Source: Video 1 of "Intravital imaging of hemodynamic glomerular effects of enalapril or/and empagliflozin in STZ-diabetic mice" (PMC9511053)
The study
The authors image the kidney of living, anaesthetised male C57BL/6 mice, made diabetic with streptozotocin, through an abdominal window by multiphoton microscopy. They measure single nephron filtration rate and arteriole width in the same nephrons before and after 3 days of placebo, enalapril, empagliflozin or both drugs.

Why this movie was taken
The file has no descriptive caption; it appears to be an example recording for the single nephron filtration measurement. Lucifer Yellow, a freely filtered dye (apparently yellow-green here), is injected into the tail vein by pump during recording. Blood vessels are labelled with Angiospark680 (magenta); Hoechst labels nuclei (cyan in the matching figure). The method uses superficial glomeruli with a connected proximal tubule. One panel, 32 frames; the method states 6 frames per second, but the file's timing is not confirmed. Scale bar 20 µm. Treatment group and day are not stated.

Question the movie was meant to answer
Where does the injected dye appear over time, and how does its signal change in the vessels, glomerulus and tubules?

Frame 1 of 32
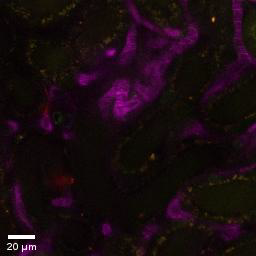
The superficial cortex is perfused and the nephrons are at baseline, before a clear Lucifer Yellow bolus has arrived. Angiospark stays in plasma and outlines a looping vascular mass, most likely the glomerular tuft cut at one level, along with peritubular capillaries running between the tubules. Fine dark stripes in several vessels are probably red cells, which exclude the label and are smeared as they move during scanning, so blood appears to be flowing.

Normally, pressure in the tuft drives water and small solutes across endothelium, basement membrane and podocyte slits into Bowman's space, while cells and most protein stay behind. Filtrate then enters the proximal tubule, whose epithelium reclaims most of it and returns it to the peritubular capillaries.

Lucifer Yellow is small enough to be filtered freely, so the injection should mark plasma first, then Bowman's space, then tubular fluid. How fast the dye front moves along a tubule of known width gives single nephron filtration rate.

For now, the space around the tuft and the elongated profile just below it are nearly dark. Speckles lining the tubules are probably autofluorescent lysosomes, and the faint haze within some tubules could be autofluorescence or dye left from an earlier injection.

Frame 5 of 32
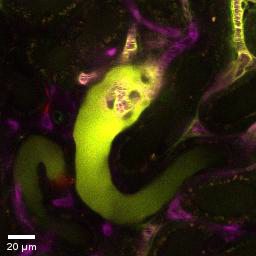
The nephron is now filtering the bolus: Lucifer Yellow enters tuft plasma, Bowman's space and the start of the proximal tubule almost together, within about one frame, then passes on through the urinary pole. The profile below the tuft is therefore this nephron's early tubule. Its lumen is brightest near the tuft and fades around the bend, as expected when bulk flow carries a still-rising dye concentration downstream. A fainter loop alongside begins to fill about two frames after the tubule start, yet before dye reaches the far limb beyond the bend. It therefore cannot be the continuation of that limb, and is probably the early tubule of a neighbouring nephron whose glomerulus lies out of view.

Red cells stand out as dark gaps in the dyed plasma. The rounded dark bodies at the tuft edge are probably podocytes bathed in filtrate. Dye also enters some other vessels and forms thin lines between tubules, suggesting leakage through fenestrated peritubular capillaries into interstitium.

The looping vessel above the tuft stays largely dye-free, so I probably included a separate, later-filling vessel in the tuft earlier.

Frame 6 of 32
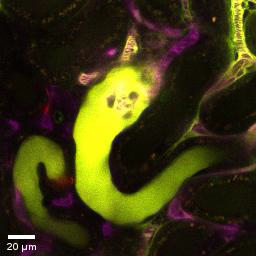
Filtration keeps feeding dye into the nephron while flow carries it downstream: Lucifer Yellow rises in Bowman's space and along the whole early proximal tubule, and the brightest stretch now reaches toward the bend. The far limb is still dimmer, so later fluid still carries filtrate made when plasma dye was lower. Near the tuft the signal looks close to saturation, so the plateau there need not mean that concentration has levelled off.

The side loop brightens too, and its front advances from the inner end over the crest, down the outer limb and round its lower turn. Its inner end and crest are already brighter than this nephron's far limb, so its dye did not come through that limb. A neighbouring nephron filtering the same bolus is the better explanation.

The putative podocytes remain dark, as expected if intact membranes exclude the dye. Neighbouring tubule lumens stay nearly dark although dyed plasma runs beside some of them. So dye probably reaches lumens mainly by filtration and flow, not across the tubule wall. The looping vessel above the tuft still carries mostly Angiospark, consistent with a later-filling vessel.

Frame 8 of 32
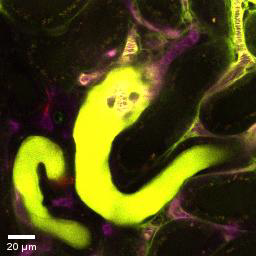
Filtrate with a higher dye concentration has now moved through the visible early proximal tubule. Lucifer Yellow is near display saturation from Bowman's space round the bend, and the far limb has brightened strongly, dimming mainly where the tubule probably leaves the focal plane. Further rises in the early tubule will be hard to read.

The side loop fills in parallel, its inner end and outer limb leading while its lower turn catches up. This order supports flow from the inner end over the crest and down. Because the loop keeps pace with, or leads, the far limb, it fits a neighbouring nephron receiving the same bolus, although its glomerulus lies out of view.

Dye also spreads through the slower blood routes: some capillaries that carried mainly Angiospark, including the upper part of the looping vessel, take on a Lucifer Yellow tint, and the thin lines around tubules extend, probably interstitial leakage. The dark epithelial band beside the filled lumens persists, so the wall shows no obvious dye uptake yet.

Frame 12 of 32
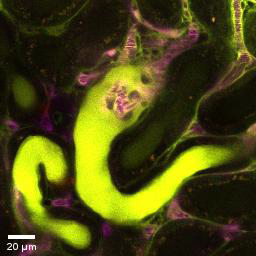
The bolus is passing out of the glomerular blood, so the nephron is now filtering plasma with less dye. Tuft capillaries lose much of their Lucifer Yellow tint first, so Angiospark plasma and dark red cells show more clearly. Bowman's space and the tubule start then dim, while the bend and far limb stay bright. This order shows fresh filtrate pushing more concentrated fluid downstream; photobleaching would not explain it well, since the far limb, scanned equally, holds its signal.

The side loop has reached near saturation and its inner end already slips from its peak, so this neighbouring tubule follows the same plasma pulse. Two previously dark lumens now fill: an oval profile beyond the side loop, and faintly the tubule inside the bend. Both are probably later proximal segments, of this nephron or of neighbours.

Around the large vessel, dye outside the wall falls along with its plasma. In a strip between tubules that carries no Angiospark, the tint is instead still rising, which suits interstitium filling slowly by leakage. The looping vessel above the tuft gains a slight tint, consistent with later-arriving blood. The putative podocytes still exclude dye.

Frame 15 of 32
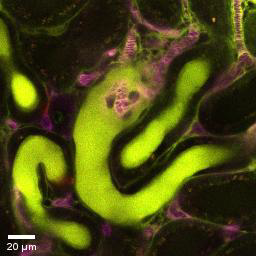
The dye pulse is moving out of the early nephron and into later tubule segments, because weaker filtrate keeps entering behind it. Lucifer Yellow falls in Bowman's space and the early tubule, then round the bend, while the far limb dims least. The side loop, probably a neighbouring nephron, washes out in the order it filled: its inner end and crest dim while the outer limb stays bright, further supporting flow from the inner end.

The tubule inside the bend fills steeply, its lower end about one frame ahead, so fluid probably runs from there upward. Brief tissue movement, probably breathing, shifts the optical plane in frame 13 and hides the narrow middle of this tubule for that frame only. The oval profile nears saturation, and an adjoining lumen beyond it then lights up. These segments now outshine the early tubule mainly because they carry the pulse's peak, although water reabsorption may also concentrate the dye.

Their epithelium stays dark, as do several neighbouring lumens, probably still later segments or other nephrons. Strips between tubules without Angiospark hold their tint while plasma dye falls, suggesting that some interstitium clears more slowly than plasma; around the large vessel the two fall together.

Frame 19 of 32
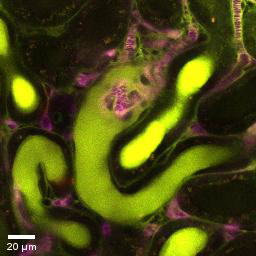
The dye pulse has now left the visible early proximal tubule and is crowding into later segments. Lucifer Yellow has evened out from Bowman's space to the far limb, which has lost its lead. The nephron is thus still filtering, but from plasma carrying only a lower, slowly falling tail of dye, while the tuft shows mostly Angiospark and red cells. The side loop's outer limb and lower turn have also dimmed, completing its washout in filling order.

The tubule inside the bend saturates, lower end first, and the lumen adjoining the oval profile brightens strongly. A previously dark lumen below the bend goes from faint to near saturation, supporting the idea that some dark lumens were later segments, of this nephron or neighbours. Water reabsorption probably concentrates the poorly reabsorbed dye here, though saturation prevents a direct comparison.

The epithelium around even the brightest lumens stays dark, so the dye remains largely luminal, with no obvious uptake.

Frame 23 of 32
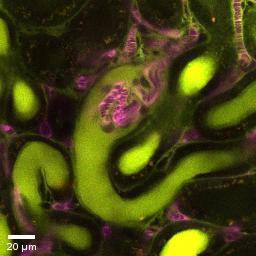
The dye pulse keeps moving into later tubule segments, while the early nephron holds a low, nearly even level of Lucifer Yellow from Bowman's space to the far limb, probably because recirculating plasma dye is still being filtered. A lumen above the far limb, dark until now, fills steadily from a faint trace, and another beyond the side loop's lower turn fills just ahead of it. Their late arrival fits more distal stretches of this nephron or of neighbours.

Segments that were saturated begin to wash out: the lower end of the tubule inside the bend and the oval profile beyond the side loop slip from their peak by frame 22 as weaker fluid follows. The lumen below the bend remains near saturation, so its pulse is still passing.

In the latest frame tissue movement, probably breathing, shifts the optical plane, about ten frames after a similar shift. The tubule inside the bend therefore seems split without having constricted. The new plane exposes more tuft capillaries, filled with Angiospark, dark red cells and a reduced Lucifer Yellow tint; in nearby vessels the plasma signal is still roughly two-fifths to half of its peak, enough to supply the continuing filtrate.

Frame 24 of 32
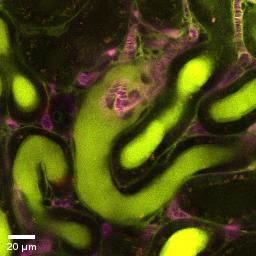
The late segments are still carrying the dye pulse, while the early nephron holds its low, even level of Lucifer Yellow, so filtration and downstream flow appear little changed. The lumen above the far limb brightens again, as does the one beyond the side loop's lower turn. Both were already rising before the tissue moved, so more dye is still arriving there, although refocusing may add a little.

Most of the other change comes from tissue movement as the optical plane returns. The tubule inside the bend is again one continuous lumen, with a dimmer, narrower neck probably where the plane grazes its edge. This confirms that its split was not a constriction. Seen in the same plane as two frames ago, its lower end is now clearly dimmer while its upper end stays brighter. Washout is therefore real and begins at the end that filled first, as flow from the lower end would predict.

Fewer tuft capillaries are in view because the plane has returned. Those visible carry Angiospark, dark red cells and only a reduced Lucifer Yellow tint, so the tuft remains perfused while the tail of the bolus recirculates.

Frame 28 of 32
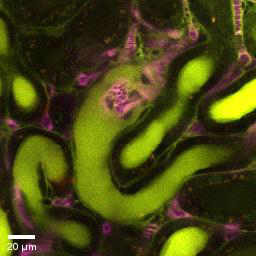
The dye pulse is now passing from the middle segments into later-filling ones. The lumen above the far limb brightens to saturation and becomes the brightest in view, while the tubule inside the bend dims gradually in both lobes. The optical plane now stays nearly steady and the lumen keeps its shape, so washout continues: weaker filtrate is replacing the pulse. The oval profile and the lumen below the bend also slip from their peaks, and the lumen beyond the side loop's lower turn passes its peak. At the field's edge beyond the lumen below the bend, one more lumen takes a first faint tint.

This timing fits the late lumens lying further downstream, but neighbouring nephrons with a longer path or slower flow could give the same delay. Water reabsorption probably helps keep the dye concentrated there.

The early tubule and side loop hardly change, consistent with continued filtration of a low plasma tail. The tuft remains perfused with Angiospark plasma and red cells, and the epithelium around the late lumens stays dark, so the dye still appears mainly luminal.

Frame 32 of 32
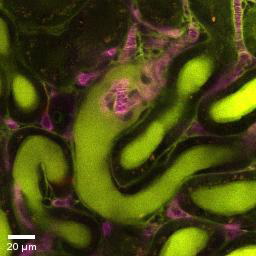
The dye pulse reaches still later tubule segments as the recording ends. The lumen beside the far limb, dark until now, takes a faint tint and then brightens steeply with Lucifer Yellow, and another lumen beyond it, at the field's edge, brightens about two frames ahead. The first is dimmer toward the bend, but it brightens at nearly the same time along its visible length, so the gradient probably reflects where the lumen leaves the focal plane and does not reveal flow direction. Its wall contains lysosome-like speckles, which suggests late proximal rather than distal tubule. Whether it belongs to this nephron remains open.

This lumen lay next to dye-filled tubule for most of the movie yet stayed dark, strong support for delivery by flow rather than across epithelium. The lumen above the far limb now slips slightly from its peak, so washout is probably starting there too.

The early tubule holds its low, even signal and the tuft remains perfused, consistent with continued filtration. Several lumens above the tuft never fill, so their dye is either still to come or too faint to see.

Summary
The glomerulus filters Lucifer Yellow out of plasma, and bulk flow carries it along the tubule while Angiospark stays mainly in the blood. Times are in frames; at the unconfirmed 6 frames per second, the movie spans about 5 s.

The nephron was at baseline in frame 1. Dye appeared in the tuft, Bowman's space and tubule start by frames 2–3, passed the bend by about frame 5, and by frame 8 had filled the visible early tubule to near display saturation. From about frames 8–12, tuft plasma lost dye, and weaker filtrate pushed the pulse downstream. Bowman's space dimmed first, then the bend and far limb, settling at a low, nearly even level by about frame 19.

The side loop filled from frame 4, before this nephron's far limb, so it is probably a neighbouring nephron's early tubule. The pulse later reached the oval profile and the tubule inside the bend (from 11–12), the lumen below the bend (from 16, near saturation by 19), the lumen above the far limb (from about 20, near saturation by 26) and further lumens by 32. The tuft remained perfused. These later segments may belong to this nephron or to neighbours.

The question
Dye appears in tuft plasma, Bowman's space and early proximal tubule within frames 2–5, then in successively later lumens through frame 32. Plasma dye peaks near frames 7–8 and falls to roughly two-fifths to half of its peak signal, which keeps feeding the filtrate. The early tubule peaks near frames 8–10, then declines to a persistent low level, while later lumens peak with increasing delay. Some dye also outlines vessels and tubules, probably in interstitium.

The movie clearly answers where dye goes and in what order for the glomerulus and its attached tubule (frames 3, 5, 8, 12, 15, 19). It answers only partly for later segments and concentrations, because connections leave the plane and signals saturate. The front travels about 50 µm per frame through an early tubule about 18–27 µm wide; at 6 frames per second and assuming a round lumen, that is roughly 7 nl/min, near values reported for mice (7–12 nl/min; PMC9192459, PMC3814914). Unconfirmed timing and lumen depth make this a plausibility check, not a measurement, and no treatment effect can be judged.

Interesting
1. Late lumens reach near saturation although their pulse has travelled further. Water reabsorption may offset dilution by spreading; the dye itself is described as non-resorbable (PMC8210690). Confidence is moderate, since several nephrons may contribute. Unsaturated imaging with volume tracing could compare the area under each segment's dye curve; for a conserved dye, its rise along one nephron would estimate fluid reabsorption.

2. A strip between tubules without Angiospark fills slowly, peaks near frame 13 and keeps about 80% of that signal at frame 32, when vessel dye is at half its peak or less. Around the large vessel, dye outside instead falls with plasma. Leakage into interstitium that exchanges quickly beside vessels and clears slowly elsewhere is likely; a slow, thin vessel or glow from deeper dye is an alternative. Confidence is moderate. Co-injecting a large dextran, and comparing diabetic with control mice, would test size-dependent leakage.

3. The looping vessel above the tuft takes up dye late. Its upper branch tints by frames 6–8, while the limb joining the tuft tints from the tuft end outward until about frame 12, still gaining as nearby filtrate fades, so glow alone is unlikely. About 40 µm in five or more frames seems slow for efferent arteriolar blood; a slow capillary or dye spreading around the vessel are alternatives. Confidence is low. Red-cell line scans and a z-stack would establish flow direction and connection.

